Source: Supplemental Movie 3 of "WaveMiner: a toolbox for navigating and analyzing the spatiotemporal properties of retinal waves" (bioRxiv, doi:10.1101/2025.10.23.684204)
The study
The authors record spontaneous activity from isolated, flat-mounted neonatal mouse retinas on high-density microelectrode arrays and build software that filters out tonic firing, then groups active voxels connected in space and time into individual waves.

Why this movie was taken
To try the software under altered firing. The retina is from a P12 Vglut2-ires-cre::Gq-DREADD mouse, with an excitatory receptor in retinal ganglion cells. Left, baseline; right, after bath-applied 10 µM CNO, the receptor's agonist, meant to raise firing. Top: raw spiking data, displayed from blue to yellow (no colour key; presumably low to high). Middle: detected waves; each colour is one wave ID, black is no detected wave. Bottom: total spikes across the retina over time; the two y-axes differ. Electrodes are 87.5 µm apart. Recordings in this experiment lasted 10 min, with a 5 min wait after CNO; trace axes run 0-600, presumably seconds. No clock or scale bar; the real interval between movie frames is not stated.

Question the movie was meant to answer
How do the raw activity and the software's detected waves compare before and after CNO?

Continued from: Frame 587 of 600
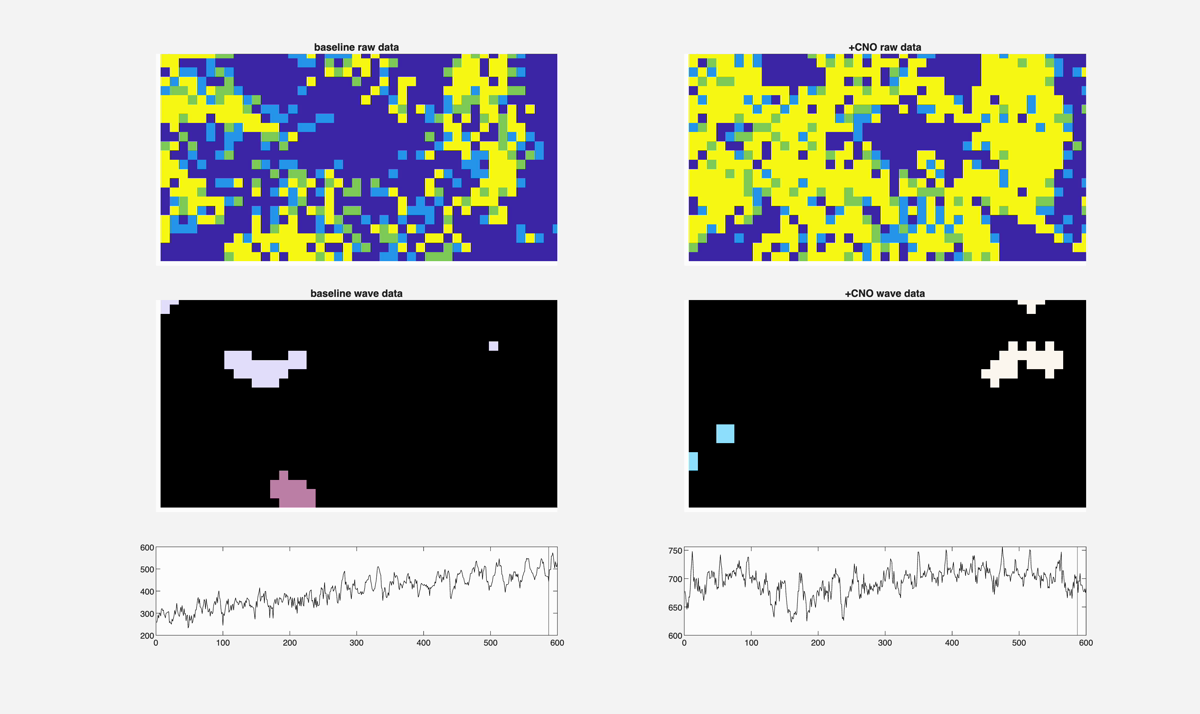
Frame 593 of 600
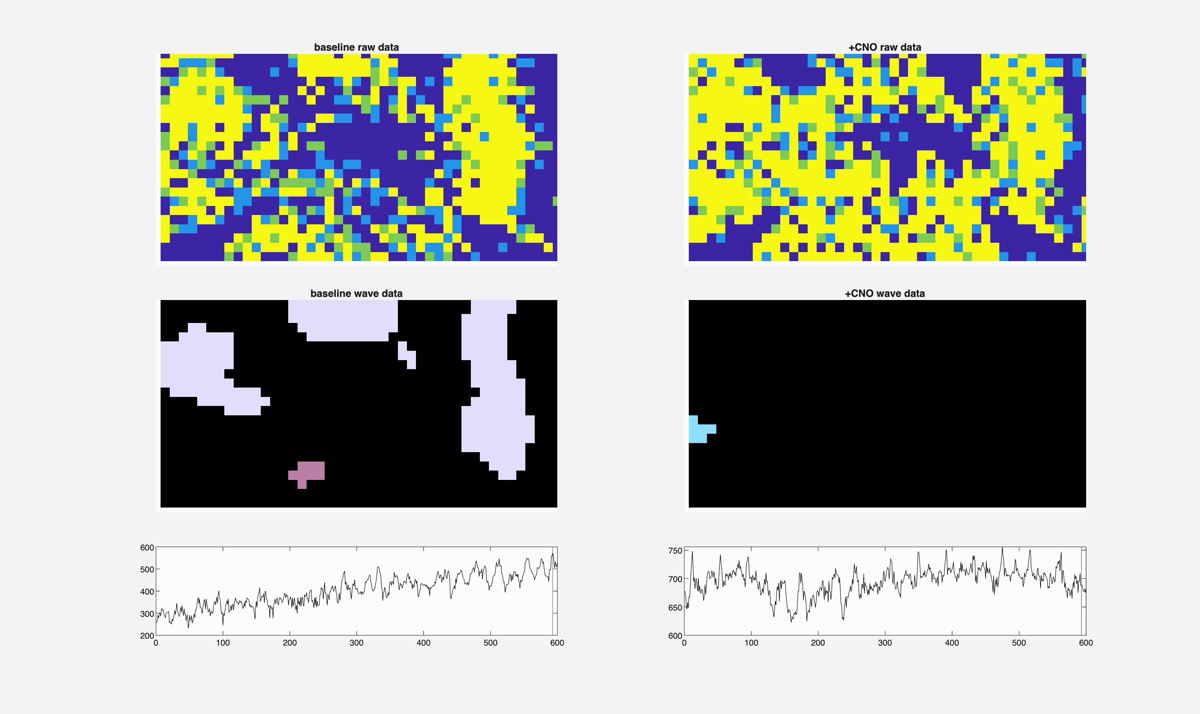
At baseline, ganglion cells enter the next widespread round about 20 frames after the last, again fitting the rhythm, and active electrodes reach about 570, the baseline recording's highest. The opposite flank reignites near its upper margin, and bursting runs down it in about five frames until roughly 20 electrodes (1.75 mm) are involved, probably through recovered bipolar-cell synapses. Inner cells left by the first flank's arm join a new upper-margin burst, which widens to about 12 electrodes. The arm's other piece turns back to fill the middle of the first flank, largely sparing the corner that burst last. My description of failing inward spread was therefore incomplete: a dwindling front can re-enter tissue able to respond. The lower-margin wave shuts off at the margin first, leaving an inner remnant.

With CNO, the opposite-flank band shrinks to its inner end and vanishes by frame 592. Only a small edge patch follows in the first flank, despite dense firing, so the drug-driven retina still shows no matching widespread detected round.

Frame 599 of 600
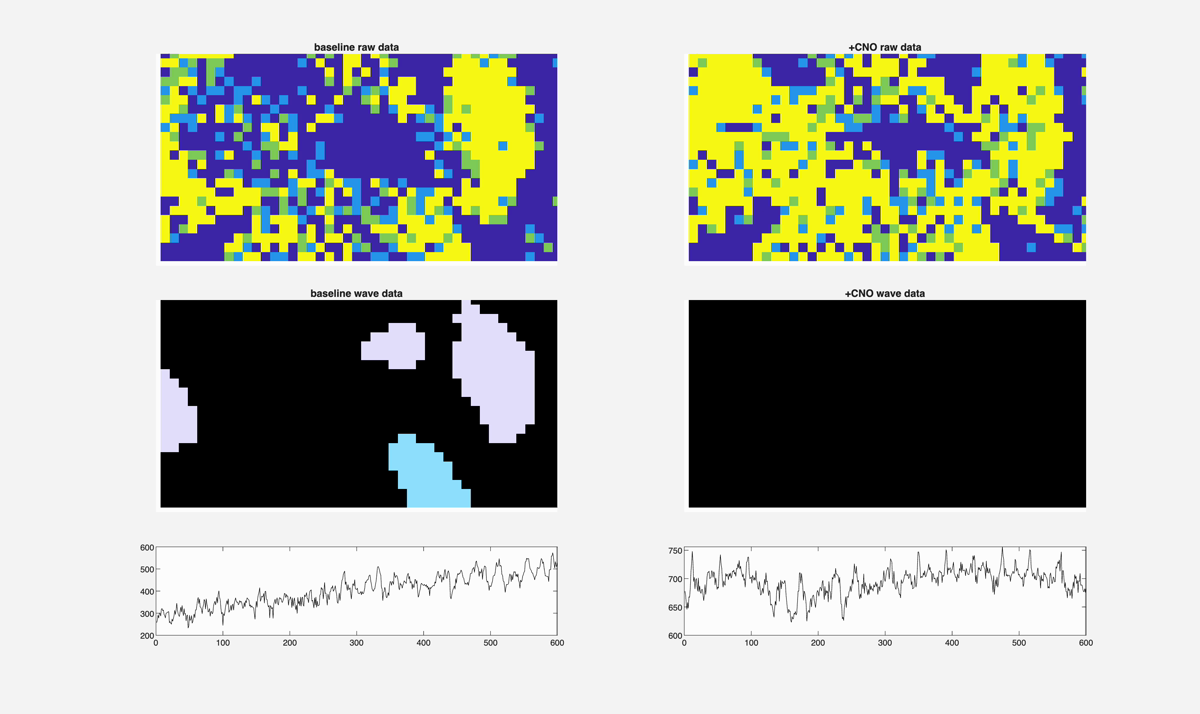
At baseline, ganglion cells leave the last peak unevenly, and active electrodes drop from about 570 to roughly 510. The first flank's wave shuts off from its inner side, retreating to a strip at the array edge. The upper-margin burst sends an arm toward the opposite flank as its starting cells quiet, touching that flank's wave by a thin bridge at frame 597 only. Real contact therefore again follows separate starts under a shared ID. The opposite flank's lower tip quiets while its upper part broadens. A new ID ignites near the lower margin at frame 596 and reaches about eight electrodes (0.7 mm) inward within three frames. It is close to where the dome burst some 25 frames ago, so this tissue too has recovered.

With CNO, the edge patch is gone by frame 595 and no wave follows, although about 675 electrodes are active. Overall, the drug-driven retina is active more widely but carries much smaller detected waves, averaging about 27 electrodes per frame against 86 at baseline, whether masked or disrupted. After a detected wave, a site's firing dips below its own average for roughly 15 frames in both conditions, so recovery after bursts survives the drug. The baseline drift still clouds how much of the increase is CNO's.

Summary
Retinal ganglion cells are the output of this P12 circuit. In other retinas of this age, bipolar-cell glutamate and gap junctions make neighbouring ganglion cells burst in sequence (PMC4861735). At baseline, bursts ignited at several sites, spread and shut off behind, consistent with refractoriness. One ran down a flank between frames 222 and 234, and a dome spread from a speck at frames 327–331, then went silent first where it began. Some tissue burst again after about 15 frames, more often after about 26. Without drug, activity widened from roughly 310 to 490 electrodes, and in the last third bursting recurred about every 21 frames. Territories overlapped in these rounds, but only weakly: the two flanks were hardly correlated.

With CNO, ganglion cells fired across most of the array, on about 620–755 electrodes, from the first frame. Bursts still travelled, for example at frames 77–86 and 559–563, and a few grew large (frames 11, 171–181 and 258). The largest swept about 1 mm from the upper margin into the first flank. Most stayed small. Firing dipped after detected waves for roughly 15 frames in both conditions, so Gq drive probably adds tonic output downstream of a generator that still works and still needs to recover.

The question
The movie answers partly. Raw activity is clearly more widespread with CNO (frame 1). The trace labelled total spikes nearly equals the number of active electrodes, so it cannot show the rise in spikes per site. Detected waves fall rather than rise: their area averages about 27 electrodes per frame against 86, the median patch is 5 against 21 (0.04 against 0.16 mm²), and a patch of at least 50 electrodes is present in 4% of frames against 45%. The difference widens as baseline waves grow. Frames with no wave are about equally common, near 5%. So the software does not turn more spikes into more waves, as intended for a tonic filter. But CNO sites were already at the display ceiling about two-thirds of the time just before a wave, so the movie cannot show whether CNO disrupts waves or tonic firing hides them. The drifting baseline, one retina, fixed order and no vehicle control also limit what can be assigned to CNO.

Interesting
1. With CNO, activity rose briefly across the array about every 41–43 frames from 309 to 516, and again near 562, with little detected as waves (none near 432). This shared rhythm could be a network oscillation in the driven retina or an outside disturbance such as perfusion. I am fairly confident in the rises, not the cause. Record drug-free and CNO retinas for longer with perfusion logged, and test whether gap-junction block abolishes them.

2. Travelling bursts and the dip after them persist under strong ganglion cell drive. The generator may be largely independent of ganglion cell output, though VGLUT2 is also found in about 10% of cones (PMC12468242), so the receptor may not be confined to ganglion cells. I am fairly confident in the dip, less in independence. Block ionotropic glutamate receptors during CNO: travelling bursts should vanish while tonic firing remains. DREADD-negative retinas would control for CNO itself.

3. A central patch and several notches narrowing inward stay silent in both conditions. They probably mark the surroundings of the optic nerve head and relieving cuts, which would divide the retina into petals and limit where waves can spread. I am confident in the silence, less in the cause. Image the mounted retina on the array, stain ganglion cells, and stimulate the patch electrically.

